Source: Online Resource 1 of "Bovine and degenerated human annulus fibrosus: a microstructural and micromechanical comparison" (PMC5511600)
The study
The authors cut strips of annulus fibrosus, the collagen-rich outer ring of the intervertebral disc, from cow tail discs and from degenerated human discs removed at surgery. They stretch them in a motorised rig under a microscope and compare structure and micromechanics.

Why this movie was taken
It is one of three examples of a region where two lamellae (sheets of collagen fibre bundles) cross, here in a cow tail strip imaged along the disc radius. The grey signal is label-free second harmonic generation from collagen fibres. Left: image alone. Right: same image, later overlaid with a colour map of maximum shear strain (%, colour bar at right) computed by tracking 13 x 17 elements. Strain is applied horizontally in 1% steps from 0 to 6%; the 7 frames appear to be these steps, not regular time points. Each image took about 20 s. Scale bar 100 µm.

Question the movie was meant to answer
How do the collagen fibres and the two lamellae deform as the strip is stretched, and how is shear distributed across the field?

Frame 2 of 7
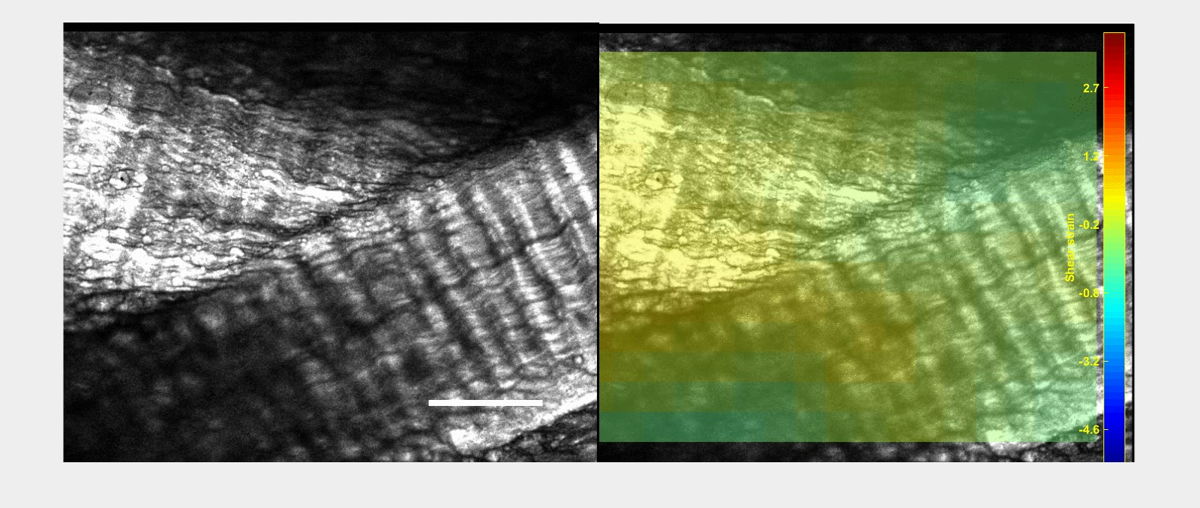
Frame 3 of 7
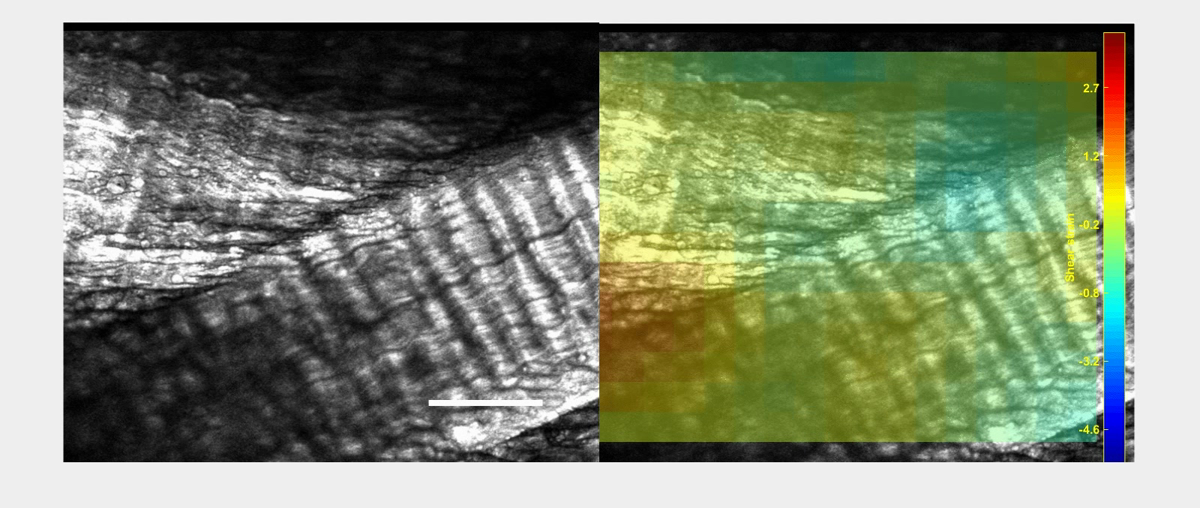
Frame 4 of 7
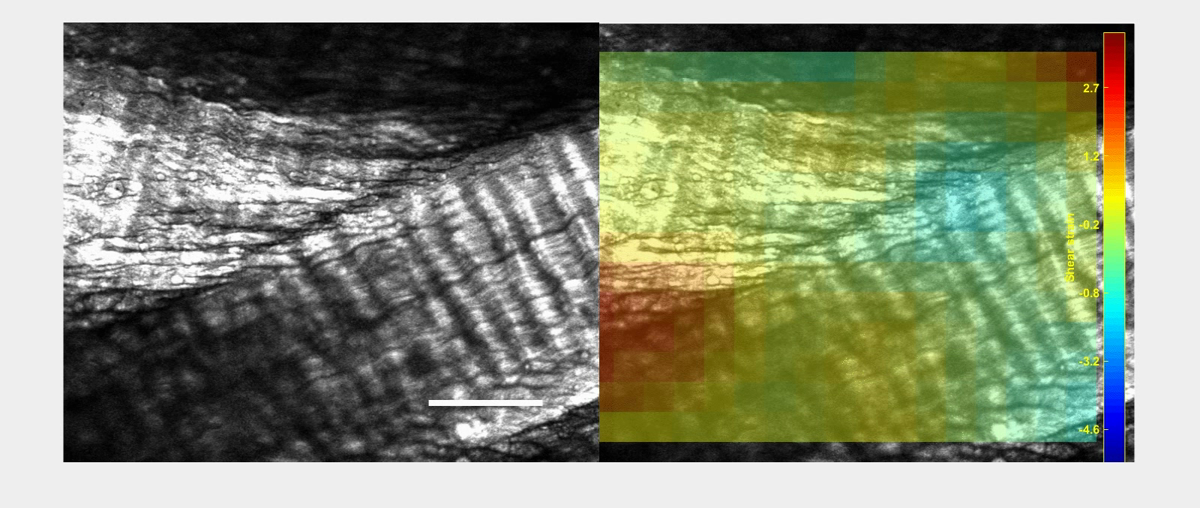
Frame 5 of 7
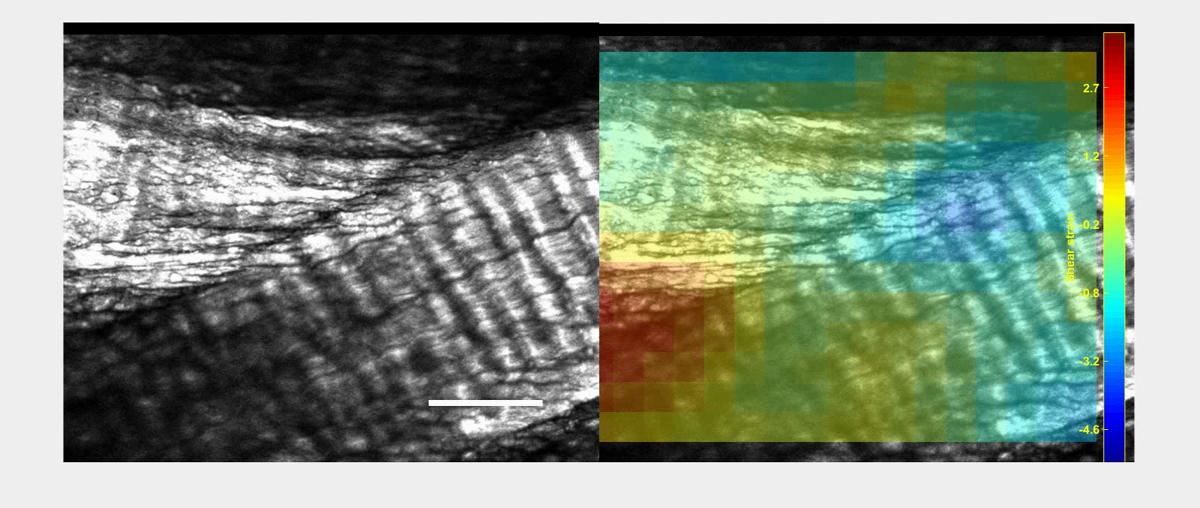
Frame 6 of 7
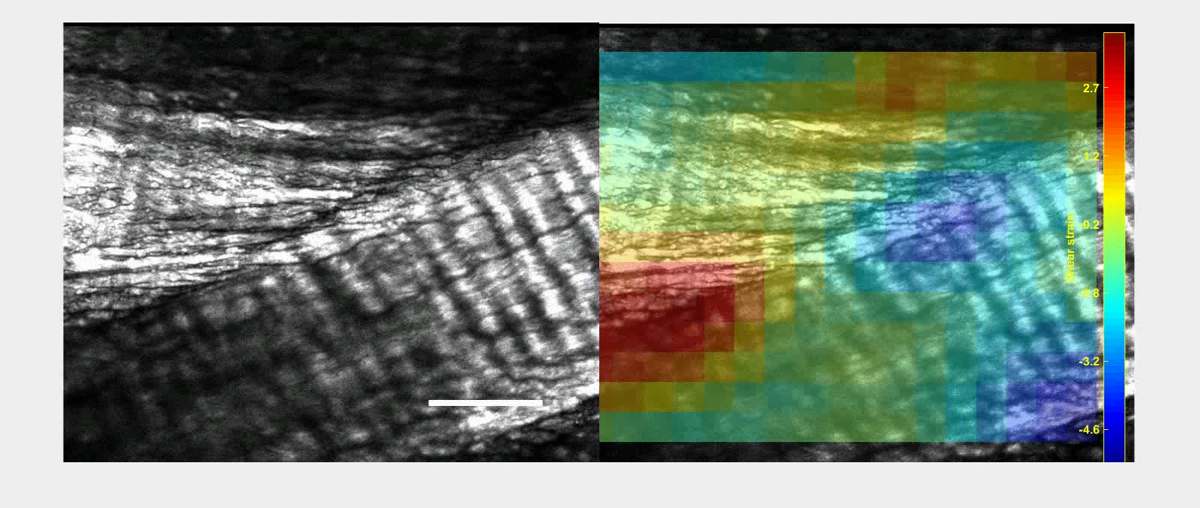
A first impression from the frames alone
The map behaves like a signed shear component, not the maximum shear named in the background. Maximum shear strain is half the difference of the principal strains and cannot be negative, yet the map has stable negative foci and its axis reads only 'Shear strain'. The notes also put the upper lamella at about 4% longer and 11-14% narrower by the end. That alone implies a tensor maximum shear near 8% (about 16% as engineering shear), but the map there stays mostly within 1-2% of zero. If it shows only shear relative to the stretch axes, the apparently quiet upper lamella may be the most distorted tissue in the field, and the two foci mark skewing rather than peak distortion. One bar label also reads -0.8 where even spacing would give about -1.7, so values between -0.2 and -3.2 are uncertain.

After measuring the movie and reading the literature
"Maximum shear" maps actually show signed axis shear
Re-tracking all three of the paper's movies indicates that the colour maps called maximum shear plot only skewing relative to the image axes, so tissue coloured as nearly undistorted can be stretched and squeezed by several times the plotted amount.

First, what is weak or untested. The authors' code and raw images are not available, so why this component was plotted is unknown. Their method paper (Vergari 2016) could not be found. The main movie is the least well tracked: 23% of its cells do not match frame 1 to frame 7 better than chance, and with lighter smoothing its agreement falls to r about 0.6.

When a strip of disc annulus is pulled sideways it lengthens and narrows. Maximum shear counts that change of shape whatever its direction and is never negative. Shear relative to the image axes counts only skewing and has a sign. The paper defines the first but prints ranges such as -2.8 to 2.6%.

I decoded the final maps and tracked the unannotated images on the authors' grids with their smoothing span; a synthetic stretch was recovered. Published maps follow exy in 3 of 3 movies: r 0.82, 0.99, 0.96, slopes 0.91, 1.19, 0.95. The best reference axes are the image axes within 2 degrees. Of 736 cells, 713 are closer to exy than to maximum shear in size, and 675 have the right sign; 47 of the 61 wrong signs are in the main movie. None of 1469 shifted or flipped maps fitted as well by rms, though narrowly in the main movie (1.19 v 1.22). Sign-flipped, offset and step-wise maximum shear all fit worse.

Size matters. Recomputed maximum shear exceeds |map| in 731 of 736 cells, with medians of 7.7, 5.4, 5.8% against 1.2, 1.8, 0.6%. In the main movie the upper lamella reads 0.05% but has 7-10% maximum shear, the lower lamella 4-5%, the junction 10.6-11.5%. The first reader's 4% and 11-14% are roughly right, but the upper lamella is not shown to be the most distorted tissue. The authors' high junction shear survives; 'much lower within the two bundles' holds only for the lower one. In the human example a 3.6-fold map contrast becomes 1.1-fold, with the interface marginally highest. These are single specimens. Out-of-plane motion could inflate the narrowing, without changing which component was plotted.

The odd fourth label repeats in 3 of 3 bars while the others are linear, so intermediate values are recoverable. Fig. 7b carries a different scale from its movie.

Nearest opened paper: PMC7804136, which maps Exy and never-negative maximum shear separately in whole discs. New here is only the mislabelling and the recomputed distribution. Whether the pooled values in Fig. 5 are affected cannot be told. This corrects one figure; it is not a new mechanism.

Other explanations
1. Maximum shear with arbitrary sign: |map| would equal maximum shear, but is smaller in 731 of 736 cells; r with |map| in well-matched cells is -0.03, 0.56, 0.29. 0.01.
2. Maximum shear with a constant subtracted: rms after a free offset 3.74, 1.57, 2.40 against 1.02, 0.26, 0.28 for exy; negative of maximum shear 5.41, 1.03, 1.61. 0.01.
3. Step-wise ('instantaneous') strain: cumulative exy beats incremental exy in 15 of 15 movie-steps tested; increment maximum shear r -0.85 to 0.42. 0.01.
4. Engineering shear 2exy: rms 2.13, 1.62, 1.07 against 1.19, 0.47, 0.31. 0.02.
5. Fibre-frame or other rotated axes: best rotation -1 to -2 degrees, single global rotation only; a locally varying fibre frame was not tested. 0.01.
6. Tracking or focus artefact makes the large contraction: synthetic control argues against it, and the better-matched movies give eyy -7.4 and -6.2%. Out-of-plane motion or tissue flattening cannot be excluded in the main movie; it would change the size of maximum shear, not which component was plotted.
7. The faulty colour bar creates the negatives: no, one label of six is wrong.

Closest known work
PMC5511600 (opened, source): same maps, contradictory definition, not recognised.
PMC7804136 (opened at passages): nearest other paper. It maps Exy separately from maximum shear in living discs, the latter ranging 0 to 37%, never negative. Same: the two quantities look different in one tissue. Differs: MRI, whole cervical discs in bending, no lamellae, nothing about these maps.
PMC7859352 (opened at passages): positive maximum 3D shear, 5.7-8.1% averages, whole compressed discs.
PMC4455908 (opened at passages): inter-lamellar mechanics of ovine annulus, no such map in the passages.
PMC6825023 (opened at passages): overlapping authors, no correction found.
PMC5698377 (abstract opening only): principal strain avoids axis dependence in heart.
Vergari et al. 2016, the method source, was not found in two targeted searches and was not read; it might state the convention.
Left as new: only that these three maps are mislabelled, and the recomputed distribution.

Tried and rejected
Dense optical flow produced no output; patch correlation was used instead. uxy, uyx, rotation, exx, eyy, half(exx-eyy) and 2exy were compared and explain the maps less well than exy over the three movies. Offset, sign-flipped and incremental versions of maximum shear were rejected. Correlation alone against the shift/flip null was judged weak evidence in the main movie. First human region test used map thresholds, which is circular for the map contrast; repeated with a hand-placed boundary, same result. 'Upper lamella is the most distorted' rejected: junction is equal or higher. The dark top strip (16-17%) was excluded, since its match quality of 0.51 is close to the random level of 0.47. The label-is-bar-centre idea fits OR2 (-2.13) while OR2's map midrange (-2.40) does not; for OR1 and OR3 only the map midrange was computed (-0.79, -0.05), so this cause is left open.

